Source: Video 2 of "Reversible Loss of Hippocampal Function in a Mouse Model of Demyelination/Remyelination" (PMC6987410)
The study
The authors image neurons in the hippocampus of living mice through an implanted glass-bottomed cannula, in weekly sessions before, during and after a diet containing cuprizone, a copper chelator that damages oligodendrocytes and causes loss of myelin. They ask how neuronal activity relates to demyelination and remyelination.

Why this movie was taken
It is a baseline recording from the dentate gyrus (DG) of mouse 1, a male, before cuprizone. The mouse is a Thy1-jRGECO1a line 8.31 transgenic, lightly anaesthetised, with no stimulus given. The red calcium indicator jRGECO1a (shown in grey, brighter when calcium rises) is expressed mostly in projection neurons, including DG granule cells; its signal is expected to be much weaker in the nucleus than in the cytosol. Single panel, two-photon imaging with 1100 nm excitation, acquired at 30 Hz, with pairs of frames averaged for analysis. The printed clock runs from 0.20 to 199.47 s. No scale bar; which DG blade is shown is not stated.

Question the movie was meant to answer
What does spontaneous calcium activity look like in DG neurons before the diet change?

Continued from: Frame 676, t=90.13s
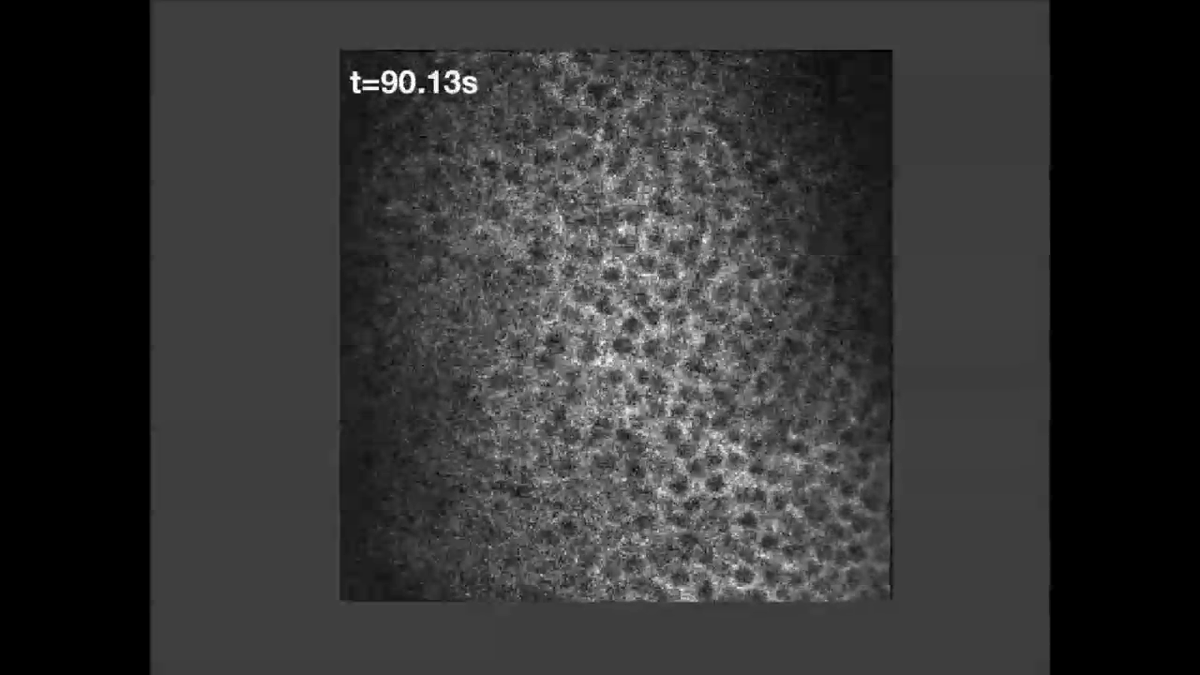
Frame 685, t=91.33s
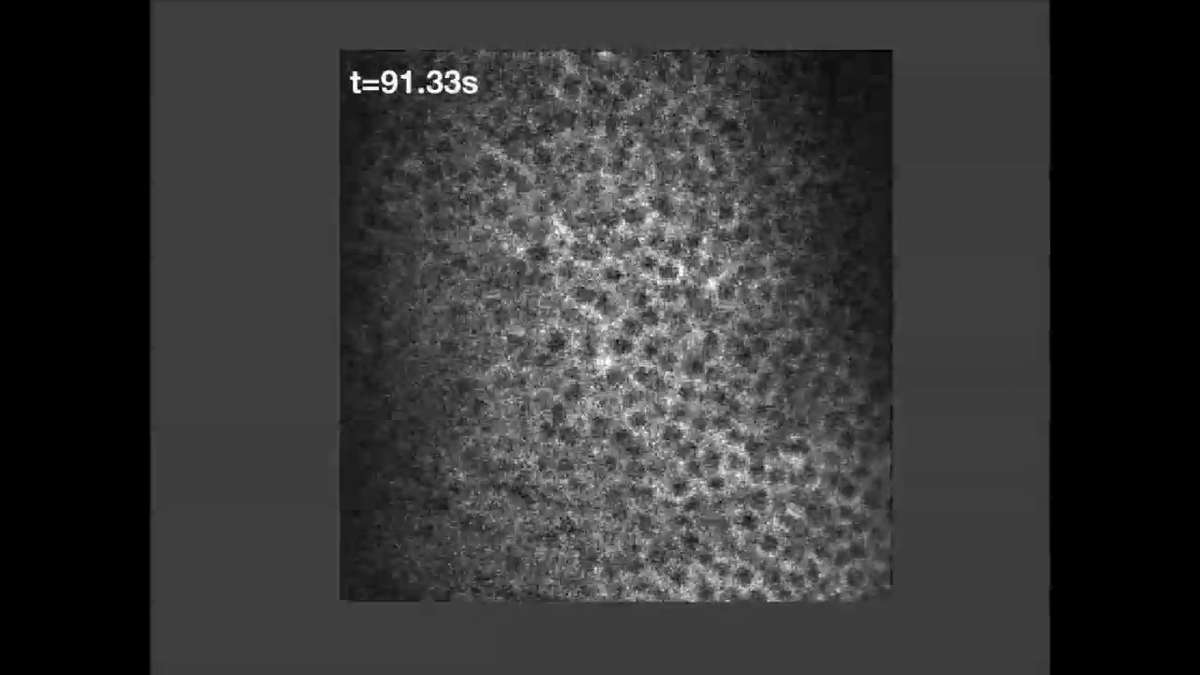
Granule cells are firing again after the brief quiet, with a few scattered sites active at overlapping times. A compact patch in mid-band, near baseline at 90.13 s, rises by 90.53 s and stays equally high through 91.33 s. Calcium held up for about 0.8 s suggests a burst or repeated spikes, though slow clearance and indicator unbinding could contribute. The rise is modest, and with no dark centre it may be a soma cut off its nucleus or a neurite.

A nearby soma shows a cytosolic crescent at 90.53 s, little stronger than the mesh at 90.93 s, then a partial ring again at 91.33 s. It probably fired weakly twice, although both rises are small. At 91.33 s a compact spot appears a few cells beyond it, and an elongated patch elsewhere in the band, probably a neurite or soma edge. A small spot seen only at 90.53 s is tentative. Resting somata separate these sites, again favouring loosely shared input or chance over spread.

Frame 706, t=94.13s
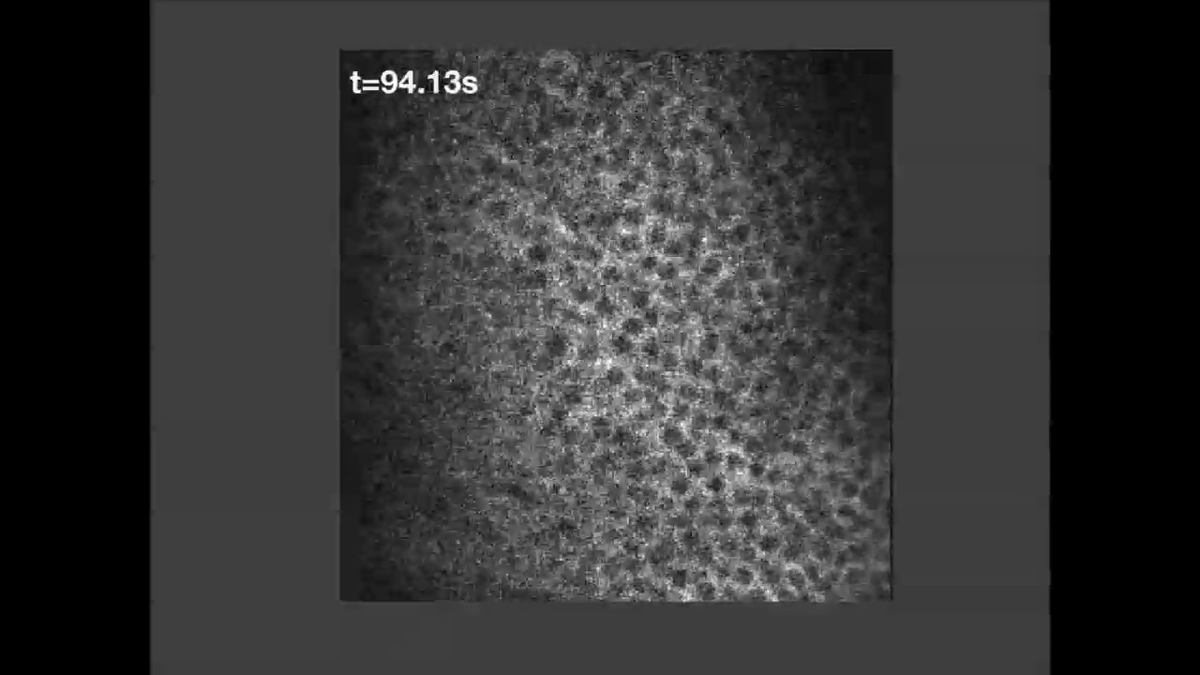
The granule cells active at 91.33 s stop firing one after another, and the layer returns to rest within about two seconds. The compact spot beyond the partial ring is largely gone by 91.73 s, while the ring itself persists as a cytosolic crescent and then sinks into the mesh by about 92.5 s. The mid-band patch lasts longest: it is as bright at 91.73 s as at 91.33 s, or brighter, so its calcium has been held up for at least 1.2 s. That strengthens the case for repeated spikes over slow clearance after a single one. It then falls sharply by 92.13 s, leaving a weak remnant at 92.53 s, probably residual calcium being extruded plus indicator unbinding.

From 93.33 s no mid-band soma stands out, so even this longer activity visibly recruited no neighbours. At 94.13 s a faint ring appears around a possible soma at the field's edge; seen only once and near the noise, it remains tentative.

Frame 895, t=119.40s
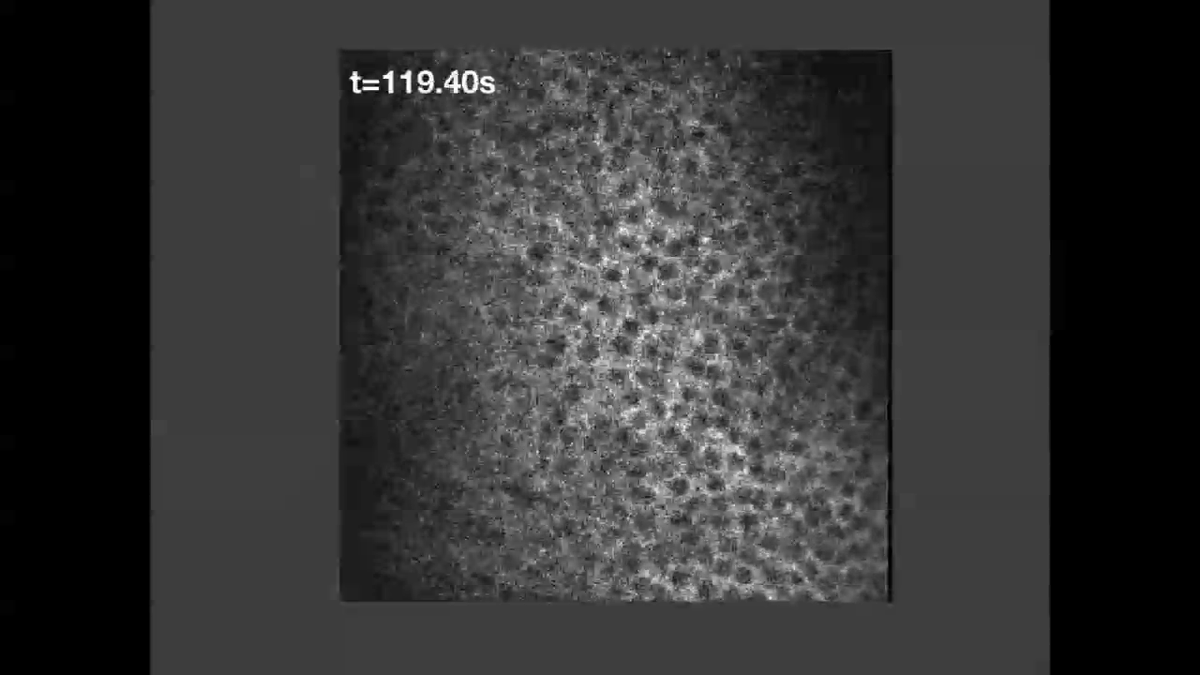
The granule cell layer alternates rest with bouts of firing in this interval, including its densest cluster so far. At 96.53 s two somata deep in the band, about one cell apart, form full bright rings together, and a third site close by lights up at 97.33 s. One of the pair is the cell seen at 8.5 and 79.33 s. Near neighbours can therefore be co-active; common input, a local connection or chance could each explain it. Isolated transients follow at about 99, 101.7 and 106 s.

From 111.4 s activity builds. An elongated site in the lower band flares at 111.80 s, a patch near the field's upper edge at 113.80 s, the flank spot with a tail from 24 s at 114.60 s, and a mid-band spot at 115.40 s. Between 115.8 and 118.6 s at least six scattered sites brighten at overlapping times: a strong patch at the field's edge, a soma arc on the far flank, mid-band rings and deeper spots. By 119.40 s the mesh is level again.

These sites are mostly far apart and follow no path, which fits loosely shared input reaching a few excitable cells better than a wave. The flank spot now fires without the ring it accompanied at 23 s, so it is a separate cell.

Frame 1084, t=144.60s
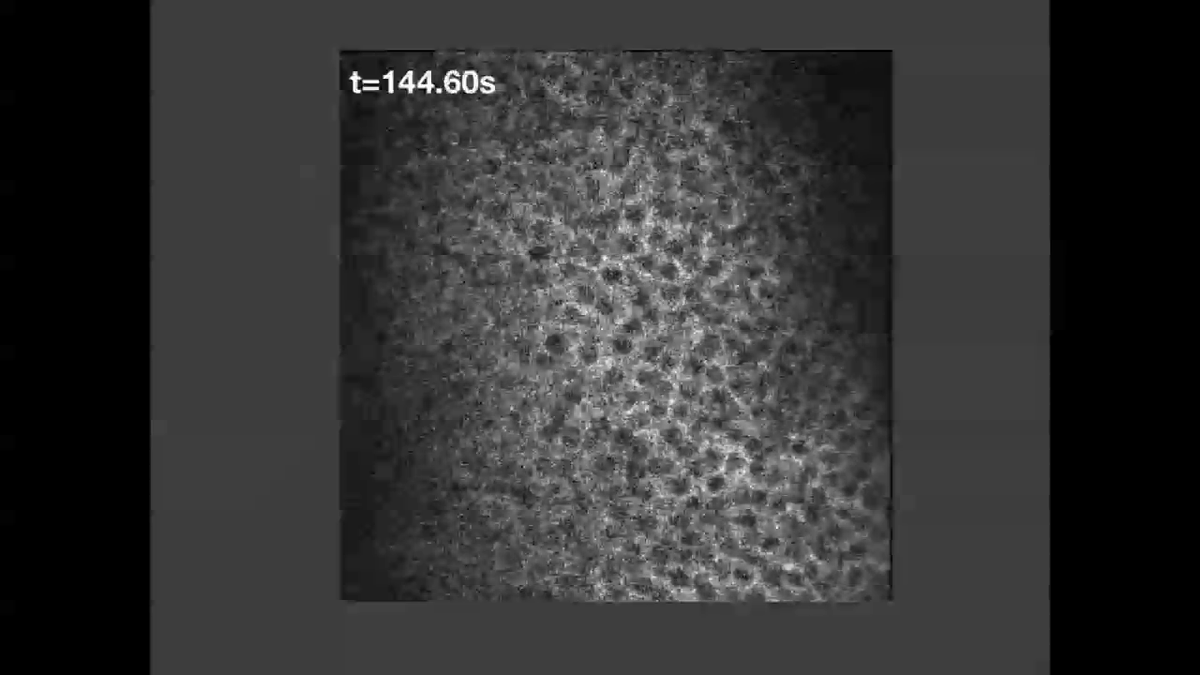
Granule cells keep firing at scattered sites, some of them repeatedly, and the layer returns to rest between events. A site cut off by the field's edge is bright from 122.2 to 123.8 s. Deep in the band, cytosol brightens around one nucleus at 125.40 s, falls back by 127.00 s, and rises again at 127.80 s, staying up for about 0.8 s. This is the cell that formed a full ring at 96.53 s, so one excitable or strongly driven cell explains much of the brightness that keeps returning in this region.

Weaker transients follow at 131.4 and 132.6 s. At 140.60 s a soma with a bright, lobed side flares toward the far flank and fades within about a second, and at 142.60 s a compact, filled spot shines strongly in mid-band, absent again by about 143.4 s. With no dark centre, that spot is probably a cell cut off its nucleus.

Each strong rise lasts about a second, in keeping with a short burst followed by extrusion, buffering and indicator unbinding. By 144.60 s the mesh is back at its earlier level, with no sign of lasting calcium accumulation.

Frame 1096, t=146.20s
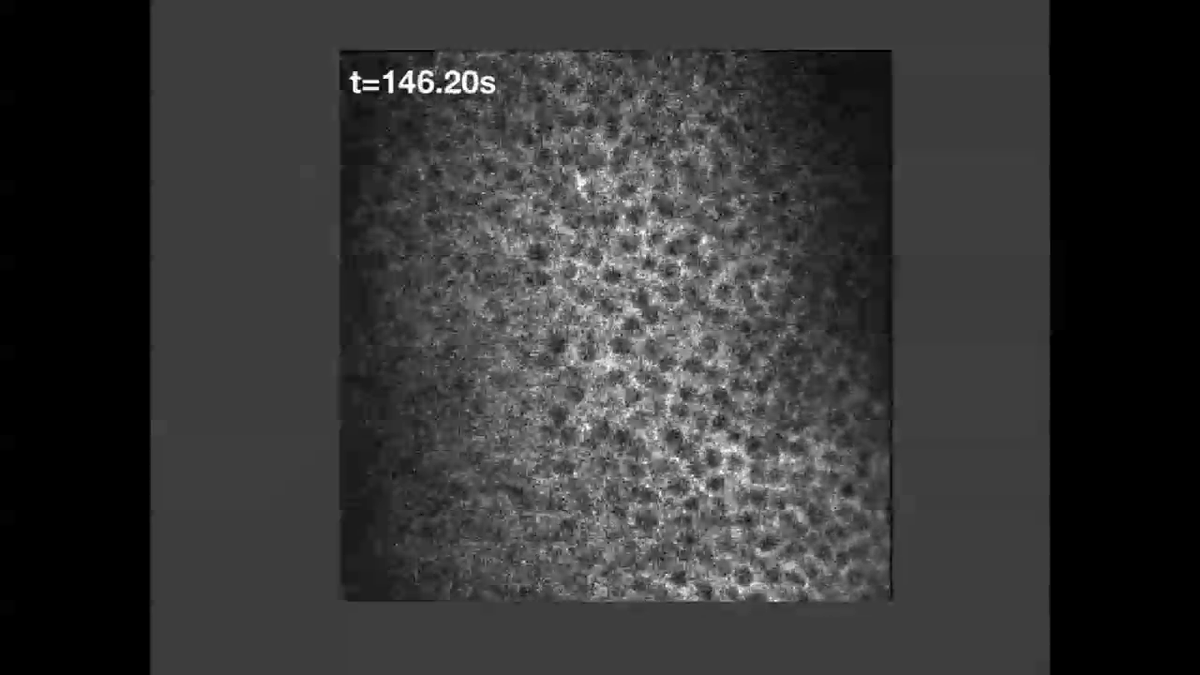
One site in the granule cell layer becomes active at the end of an otherwise quiet stretch. From 144.60 to 145.80 s no soma or neurite rises clearly above the mesh. These views are only 0.4 s apart, so this lull is less likely than the recent ones to hide the 1–2 s transients seen earlier.

By 146.20 s a compact, slightly elongated spot shines between dark nuclei in the upper part of the band, where cytosol was at baseline at 145.80 s. Calcium therefore rose within 0.4 s, which fits entry through voltage-gated channels during a spike or short burst. The spot is smaller than a full cytosolic ring, so it may be one pole of a soma or a neurite passing between cells. Its neighbours stay at rest, though it is too early to see whether others follow. The deep region that often looks raised remains only slightly bright, with no distinct transient.

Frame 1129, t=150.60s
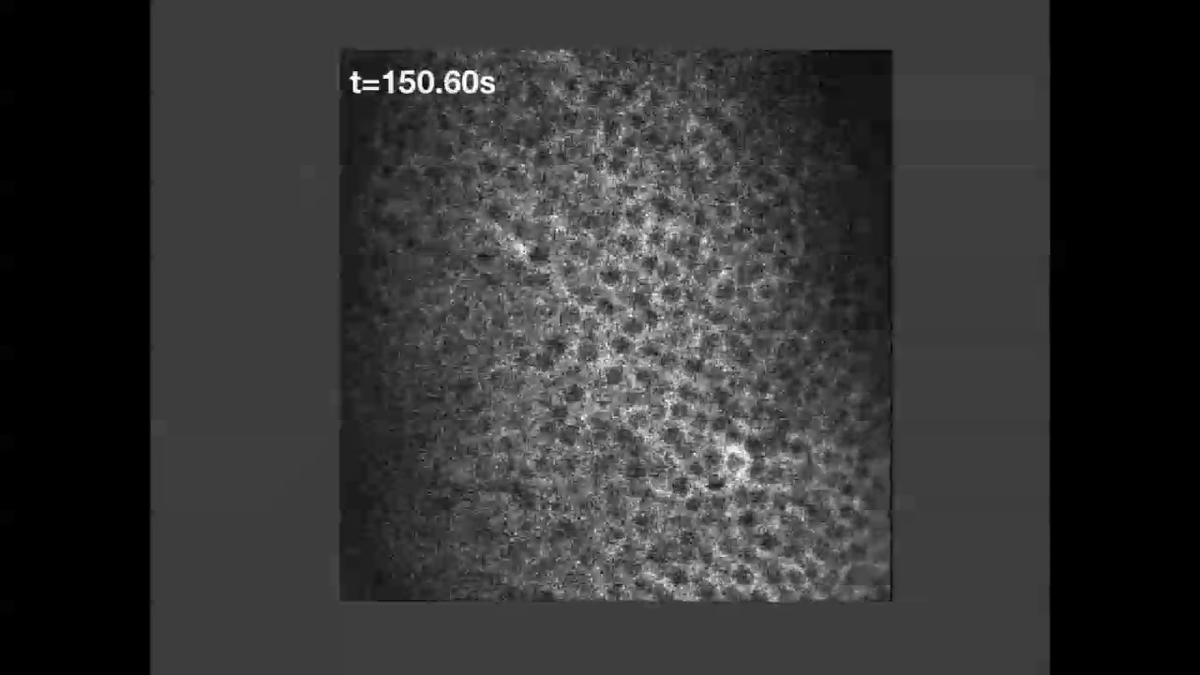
Granule cells keep firing at separate sites, and two cells used earlier fire again almost together. The spot from 146.20 s is back at baseline by 147.00 s, so it was a brief activation that recruited no visible neighbours. A small spot a few cells away stands out at 148.20 s and has largely faded by 149.00 s.

By 149.80 s the flank spot with the tail, active at about 24 and 115 s, brightens again. It peaks at 150.20 s with a faint thread running outward, probably its neurite, and is slightly weaker at 150.60 s.

Deep in the band, a soma still at baseline at 149.80 s becomes a bright, nearly complete cytosolic ring by 150.20 s and stays bright at 150.60 s. It is the cell that ringed at 28.47 s, and a different one from the deep cell that fired at 96.53 and 125–128 s, so at least two cells there fire repeatedly. The two sites start within about 0.4 s of each other, yet resting somata lie between them, so spread is unlikely; shared input or chance remains possible.

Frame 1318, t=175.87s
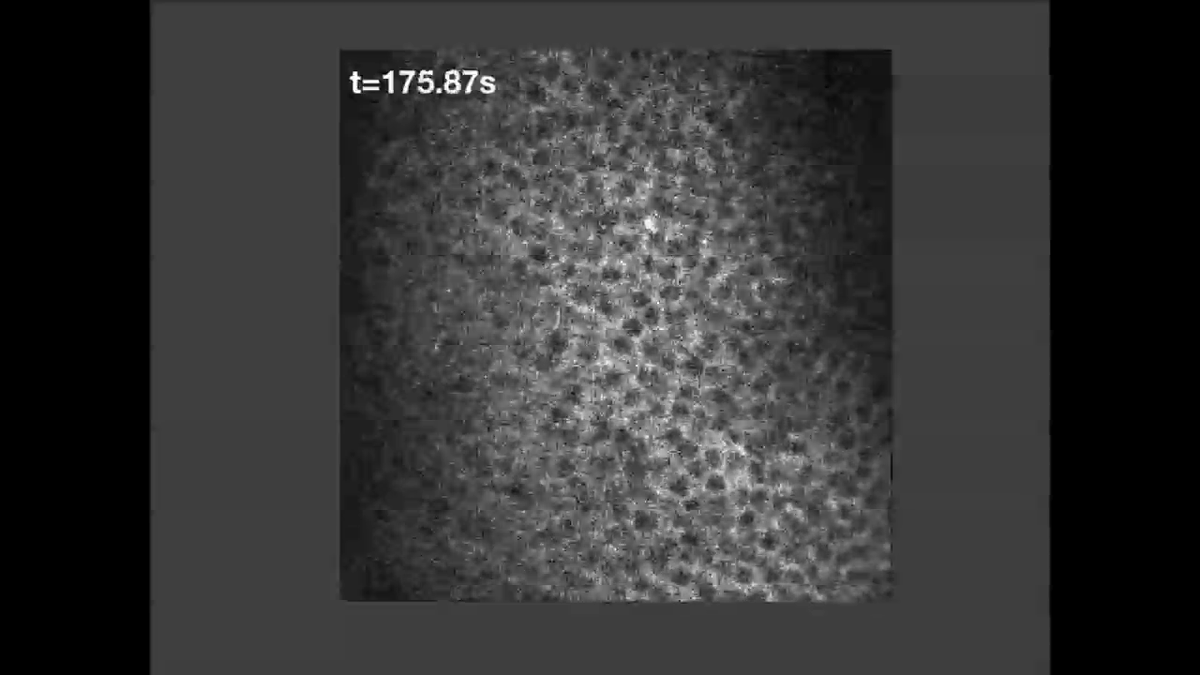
The granule cell layer keeps producing isolated transients at long intervals, many from cells active before. The deep ring of 150.60 s fades within about a second. At 151.8–152.6 s a compact site in the upper band flares strongly, where a transient was seen in the cluster near 117 s, and at 153.80 s the lobed soma of 140.60 s brightens again, followed by a small spot at 154.60 s. A faint site at the field's edge rises at 159.00 s. At 162.27 s an elongated site near the lower edge and a dim streak on the far flank appear together.

At 167.47 s cytosol brightens around the deep nucleus that also fired at 96.53 and 125–128 s. This is refiring of a known cell rather than recruitment by the cell that ringed at 150 s, many seconds before. At 173.47 s a soma on the dim far flank forms a complete ring and is nearly gone 0.4 s later, a short event.

By 175.47 s a compact spot stands out in the upper mid-band and remains at 175.87 s, probably a soma pole or neurite. Only a small set of cells supplies much of this activity, which fits differences in excitability or input, while inhibition keeps most cells silent.

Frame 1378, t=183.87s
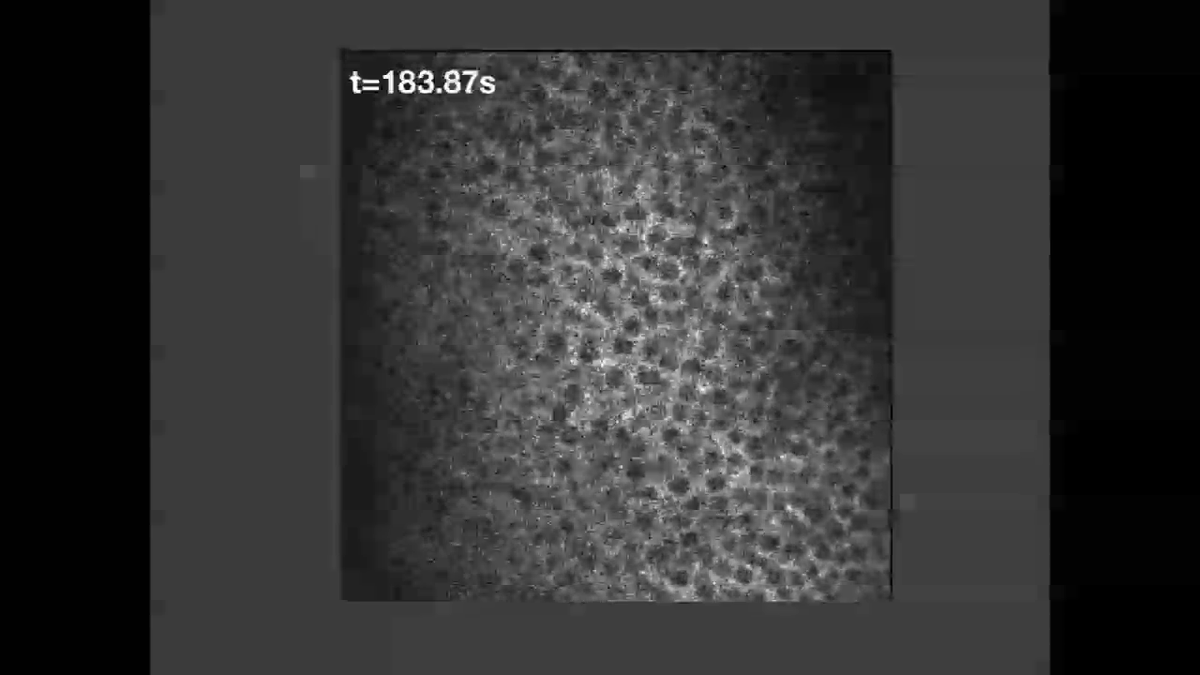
Granule cells again fire in a loose cluster of scattered sites, followed by two further activations and a return to rest. The mid-band spot of 175.87 s fades as three other sites rise from 176.67 s. A soma near the field's upper edge shows a cytosolic ring at 177.07 s, much stronger at one pole; this site has brightened before, at about 10 s. Two compact spots lie far away in the deeper part of the layer. One is brief, while the other stays high until about 178.7 s, so its cell or neurite probably fired longer or again.

From 180.27 s cytosol forms a ring around the deep nucleus that fired at 96.53, 125–128 and 167.47 s, brightest at 180.67 s. At 181.07 s a soma between it and mid-band brightens on one side as the deep ring dims, and it has faded by 182.27 s. These two are a few cells apart, so shared local input is possible, as is chance.

As around 24, 67 and 116 s, distant cells light up within about a second while resting somata lie between them. This repetition makes loosely shared input more plausible.

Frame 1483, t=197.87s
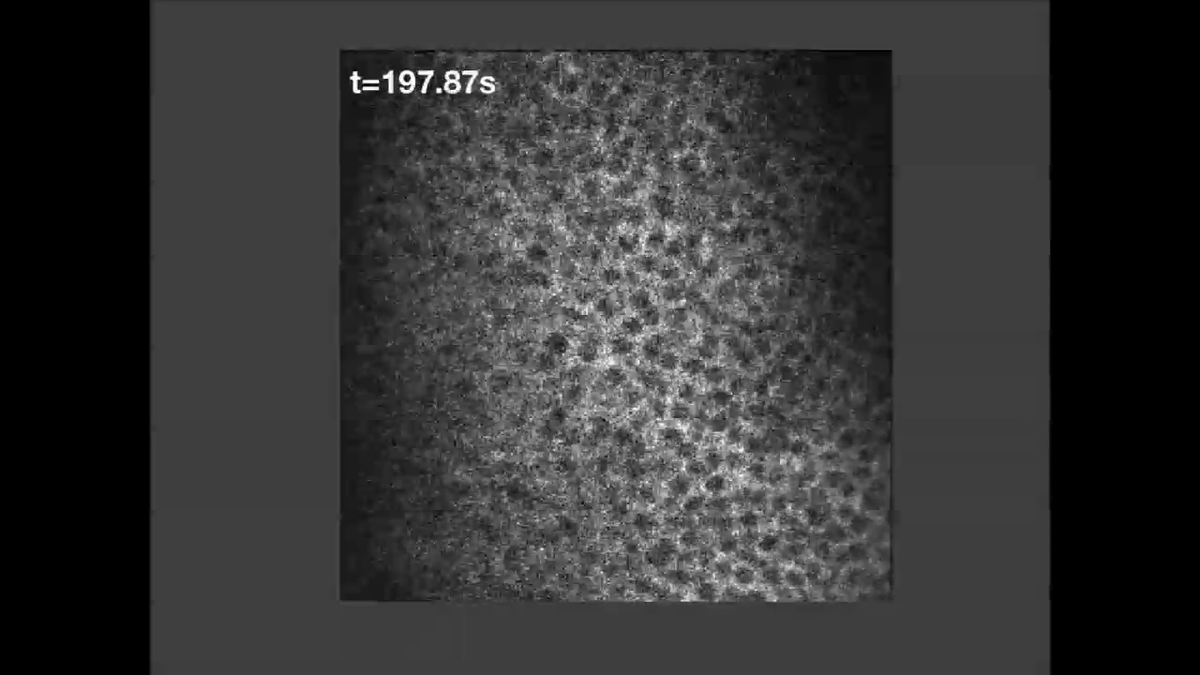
The granule cell layer is quieter here than in most of the recording, with nearly all its cells at rest and one clear transient. Between 183.87 and 195.47 s no soma forms a bright cytosolic ring; slight brightening beside a mid-band nucleus at 193.07 s is close to the noise. At 195.87 s the soma near the field's upper edge that ringed at 177.07 s brightens again at the same pole, and it has nearly faded by 196.27 s. A rise this short fits a spike or brief burst, and its return adds another example of one cell firing more than once while its neighbours stay silent.

After more than three minutes of scattered firing, the resting mesh shows no lasting rise, and its mean level is slightly lower than at the start, which suggests that pumps, exchangers and buffers keep pace with each calcium load. The baseline is sparse, mostly brief activity, often clustered in time and often from the same cells, without a visible travelling wave. Strong inhibition and light anaesthesia probably both contribute, but this movie cannot separate them.

